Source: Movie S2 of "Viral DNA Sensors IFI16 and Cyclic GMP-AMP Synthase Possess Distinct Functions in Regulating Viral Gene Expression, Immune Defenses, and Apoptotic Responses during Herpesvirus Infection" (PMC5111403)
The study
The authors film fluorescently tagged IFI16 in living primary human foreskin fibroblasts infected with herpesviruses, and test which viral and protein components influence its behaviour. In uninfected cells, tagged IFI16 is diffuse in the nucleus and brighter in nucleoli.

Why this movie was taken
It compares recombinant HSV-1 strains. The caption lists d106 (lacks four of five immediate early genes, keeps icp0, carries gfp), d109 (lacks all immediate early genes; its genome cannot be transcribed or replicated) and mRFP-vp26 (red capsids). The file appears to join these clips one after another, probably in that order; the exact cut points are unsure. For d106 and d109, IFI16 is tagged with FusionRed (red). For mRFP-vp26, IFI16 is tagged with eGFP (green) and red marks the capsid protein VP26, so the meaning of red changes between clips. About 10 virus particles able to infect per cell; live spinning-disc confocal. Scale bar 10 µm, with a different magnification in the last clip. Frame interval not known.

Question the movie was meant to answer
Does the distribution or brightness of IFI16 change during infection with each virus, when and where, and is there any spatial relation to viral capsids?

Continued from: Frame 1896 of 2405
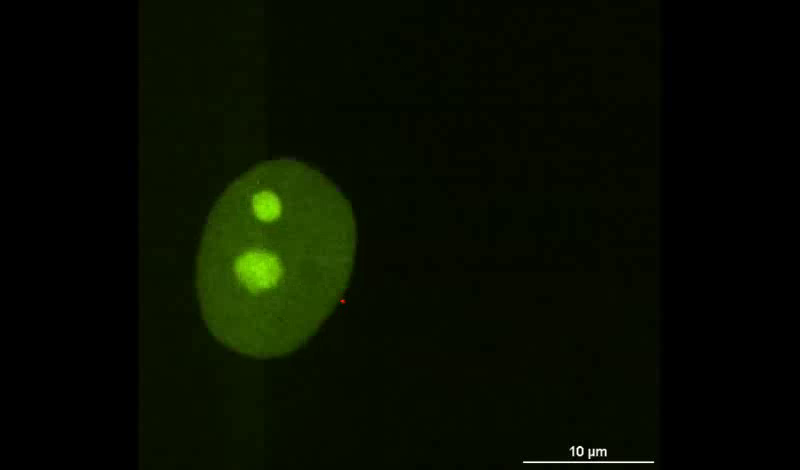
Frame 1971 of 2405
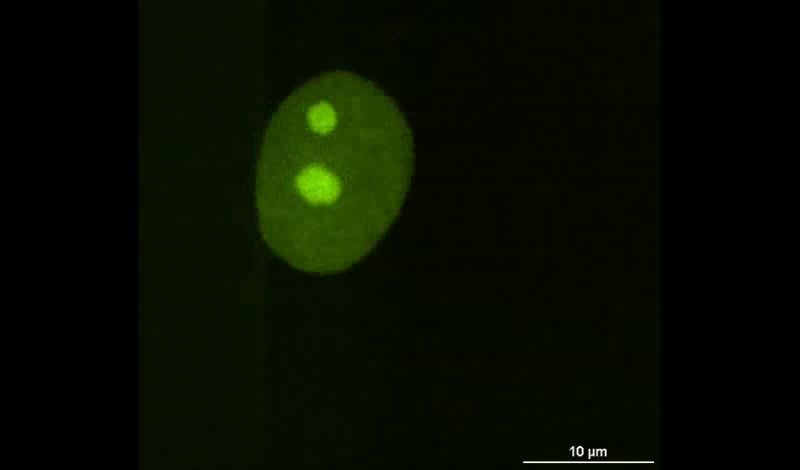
The capsid stays attached to the nuclear envelope well after the IFI16 beside it has gone, so IFI16 responds to something brief at that site rather than to the capsid shell. The nucleus travels about 8 µm, and for most of that distance the VP26 point rides with it, keeping its place on the rim relative to both nucleoli. Such co-movement, for roughly half an hour by the title's timing, strongly supports docking, probably at a pore. No IFI16 focus re-forms there, as expected if the capsid has already emptied. It is then missing from the last two views; it may have detached or left the thin optical section.

Other VP26 points come and go in the cytoplasm. One larger signal, perhaps several capsids together, lies about 2 µm outside the rim and also provokes no focus.

Nucleoplasmic and nucleolar IFI16 persist, so no ICP0-like clearance has begun. This cell may be early in infection, or its genome may not yet be expressed.

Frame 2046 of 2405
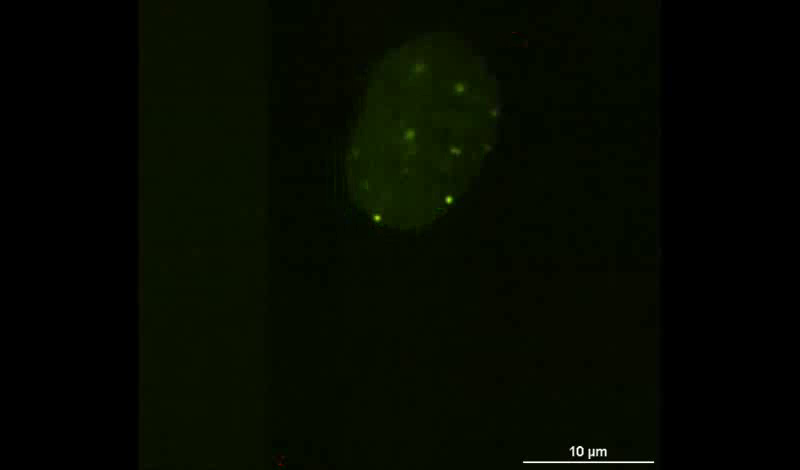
IFI16 now goes through its full infection response in this nucleus, moving from a resting distribution to many small foci and then to clearance. It starts with one bright focus at the envelope, which can be followed as it moves steadily inward, from about 0.5 to 1.8 µm below the rim in some 20 minutes. That is what a newly entered genome leaving its pore would do, although the DNA is unlabelled. More foci then appear, many along the rim, until about a dozen are present a quarter of an hour later. Nucleolar and diffuse IFI16 fall together over the next 20 minutes or so; by now the nucleoli are hardly distinct and about a third of the nucleoplasmic pool is left, while two rim foci stay bright.

A VP26 point is back on the rim for most of this, at the site where a capsid docked earlier, but its nearest foci lie about 2 µm away, so foci outnumber visible capsids and do not mirror them. The wave suggests a second response to genomes already inside. In other work IFI16 first marks genomes at the nuclear edge, then joins numerous foci that contain ICP0, and is then degraded [PMC6343039].

The abrupt decline after a long steady period argues against bleaching, and the smooth nucleus against death. It repeats the d106 sequence, fitting ICP0-driven loss, although ICP0 is unlabelled.

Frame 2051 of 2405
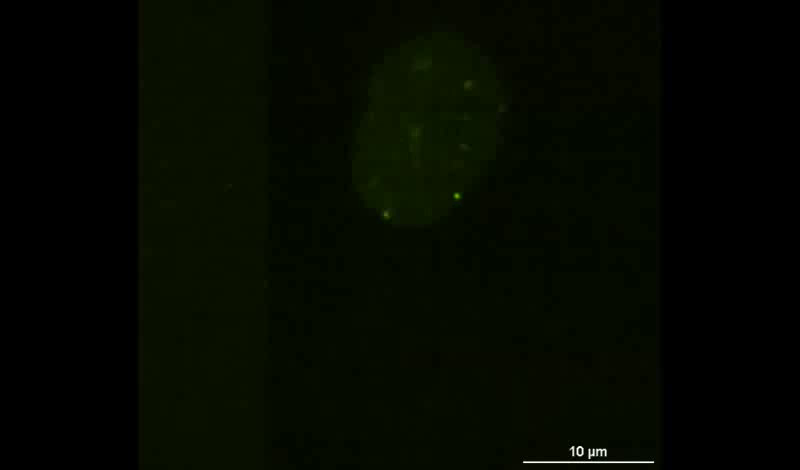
IFI16 clearance in this nucleus now reaches the foci themselves, within a few minutes by the title's timing. The remaining diffuse pool thins further, and most interior and upper-rim foci fade to near background. The two bright rim foci last longest, although both dim, one more than the other. The nucleus keeps its size, about 11.5 by 15 µm, and its smooth outline, so shrinkage or death does not explain the loss; a slight focus change could add to it.

Uneven fading again suggests that each assembly has its own lifetime. The rim foci may simply hold more IFI16, or their genomes may be newer or less accessible to ICP0, but this cannot tell which. Faint, broader patches at the centre and near one end could be nucleolar residue or dispersing foci. No VP26 is detectable beside either surviving focus, so holding IFI16 there needs no visible capsid, though one could lie out of the section.

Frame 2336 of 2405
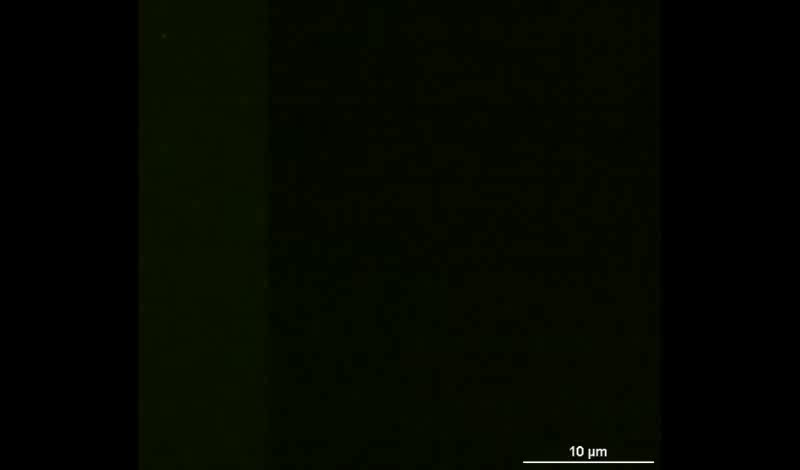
IFI16 clearance now consumes the foci as well: within about ten minutes by the title's timing both bright rim foci are gone, and the diffuse pool drops to a faint haze, under a tenth of its resting level. IFI16 held in foci therefore again outlasts the free pool only briefly, as with d106, which fits ICP0-driven degradation without showing it.

What remains is a weak nuclear haze with two broad patches, one central and one near the end. They hold steady and keep their arrangement for more than an hour and a half as the nucleus moves, favouring nucleolar residue over the dispersing foci I had considered. A small protected pool is plausible, though autofluorescence could contribute.

A VP26 point shows again and again at or just outside the rim for most of an hour, on the side where the capsid had docked, without a focus beside it. That is expected if that capsid is already empty or IFI16 is too depleted to assemble. No nuclear VP26 build-up is evident. The nucleus then migrates out of view, so its final disappearance is not further clearance.

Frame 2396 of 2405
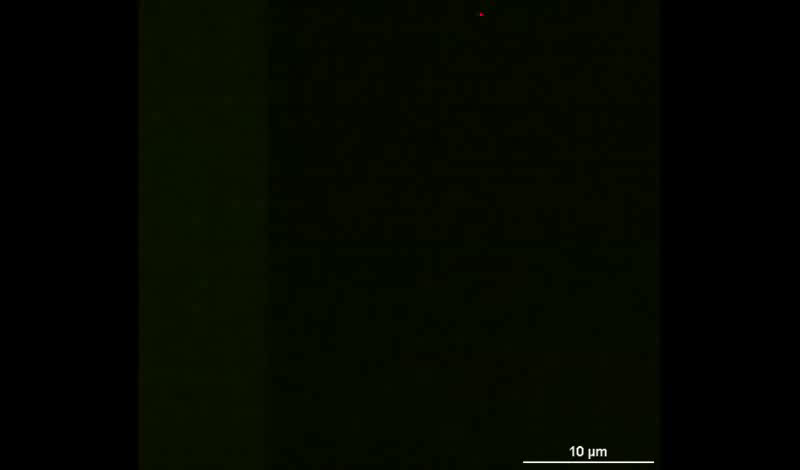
The infected nucleus does not come back into view before the end of the infection, at about seven hours by the title's timing, so its final IFI16 level stays unknown. No nuclear IFI16 pool, nucleolus or focus is detectable, which reflects the cell's departure and adds nothing to the evidence for clearance.

Only VP26 is left to follow. One point appears late and stays within about 1 µm of its place over three views, as a tethered or slowly moving capsid would, perhaps on a cell not otherwise visible. A second shows clearly once, and a weaker spot several micrometres away in the next view could be the same particle or noise. With no nuclear rim in view, docking cannot be judged.

Taken together, the clips fit brief IFI16 assembly near the nuclear envelope, possibly on incoming DNA, without viral transcription, and IFI16 loss where ICP0 can be made. Whether this cell went on to make new capsids was not seen.

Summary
IFI16 normally fills the nucleoplasm and concentrates in nucleoli (frame 151). During infection it can assemble into foci, mostly near the nuclear edge, probably on incoming viral DNA, which was never labelled.

In the d106 clip (0–12 h by its opening title), brief rim foci came first (frames 151–231). One nucleus then filled with foci and lost its IFI16 by frame 221, about an hour into infection. Two more followed by about frame 311, and a delayed cell at frames 691–811. Foci briefly outlasted the free pool. Virus-encoded GFP appeared from about frame 326, at least in two cells that had already cleared IFI16, some two to three hours after clearance.

With d109 (0–12 h), single rim foci recurred throughout the clip in three nuclei (frames 986–1596), each lasting up to about 20 minutes. No wave or loss followed, and the visible nuclei kept their IFI16 to the end.

With mRFP-VP26 (0–7 h), one brief focus formed beside a rim capsid (frames 1786–1801). A later focus moved inward from the rim (frames 1976–2011), a wave of foci followed, and all pools fell together. The last foci were gone by about frame 2066. The nucleus then left view.

The contrast fits foci forming without viral transcription, and loss requiring viral expression, probably of ICP0.

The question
The movie answers partly. IFI16 distribution and brightness clearly change with d106 and mRFP-VP26: a few transient rim foci come first, then a wave of foci, then loss of the nucleoplasmic, nucleolar and focal pools (frames 151–311, 691–811, 1786–2066). With d109 only the transient rim foci occur and the pools persist (frames 966–1621). Those foci are almost absent from the paper's mock-infected cells, so these cells probably received genomes, although infection was not shown directly.

A spatial relation to capsids is supported by one event: a focus about 0.5 µm inside a rim capsid (frames 1796–1801), first seen just before that capsid was detected. The capsid outlasted it. Later foci outnumbered visible capsids and did not mirror them (frames 1976–2046). ICP0's role remains inferred.

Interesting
1. IFI16 responds in two stages: a few transient rim foci, which d109 also gives, and a later wave just before clearance, which it does not. The wave may mark genomes that have begun expressing ICP0; in other work IFI16 joins numerous ICP0-containing foci and is then degraded [PMC6343039]. The two stages are fairly sure, being seen with d106 and mRFP-VP26; the cause is a guess. Labelled viral DNA imaged with tagged ICP0 would test it.

2. Foci outlast the free and nucleolar pools, and fade unevenly. DNA-bound multimers may resist degradation, or exchange slowly with the free pool. The order is fairly sure, having recurred in several cells, although focus shifts may contribute. Photobleaching recovery of foci, proteasome inhibition and an icp0-null virus or ICP0 RING mutant would help.

3. A VP26 point kept one site on the nuclear rim, with gaps in detection, for about two and a half hours after an IFI16 focus beside it vanished (frames 1796–2031). Empty capsids may stay at pores while IFI16 senses only a brief stage of entry. Confidence is moderate: this is one site, the gaps could hide a replacement, and its DNA content is unknown. Labelled genomes, a pore marker and full z-stacks would test it.

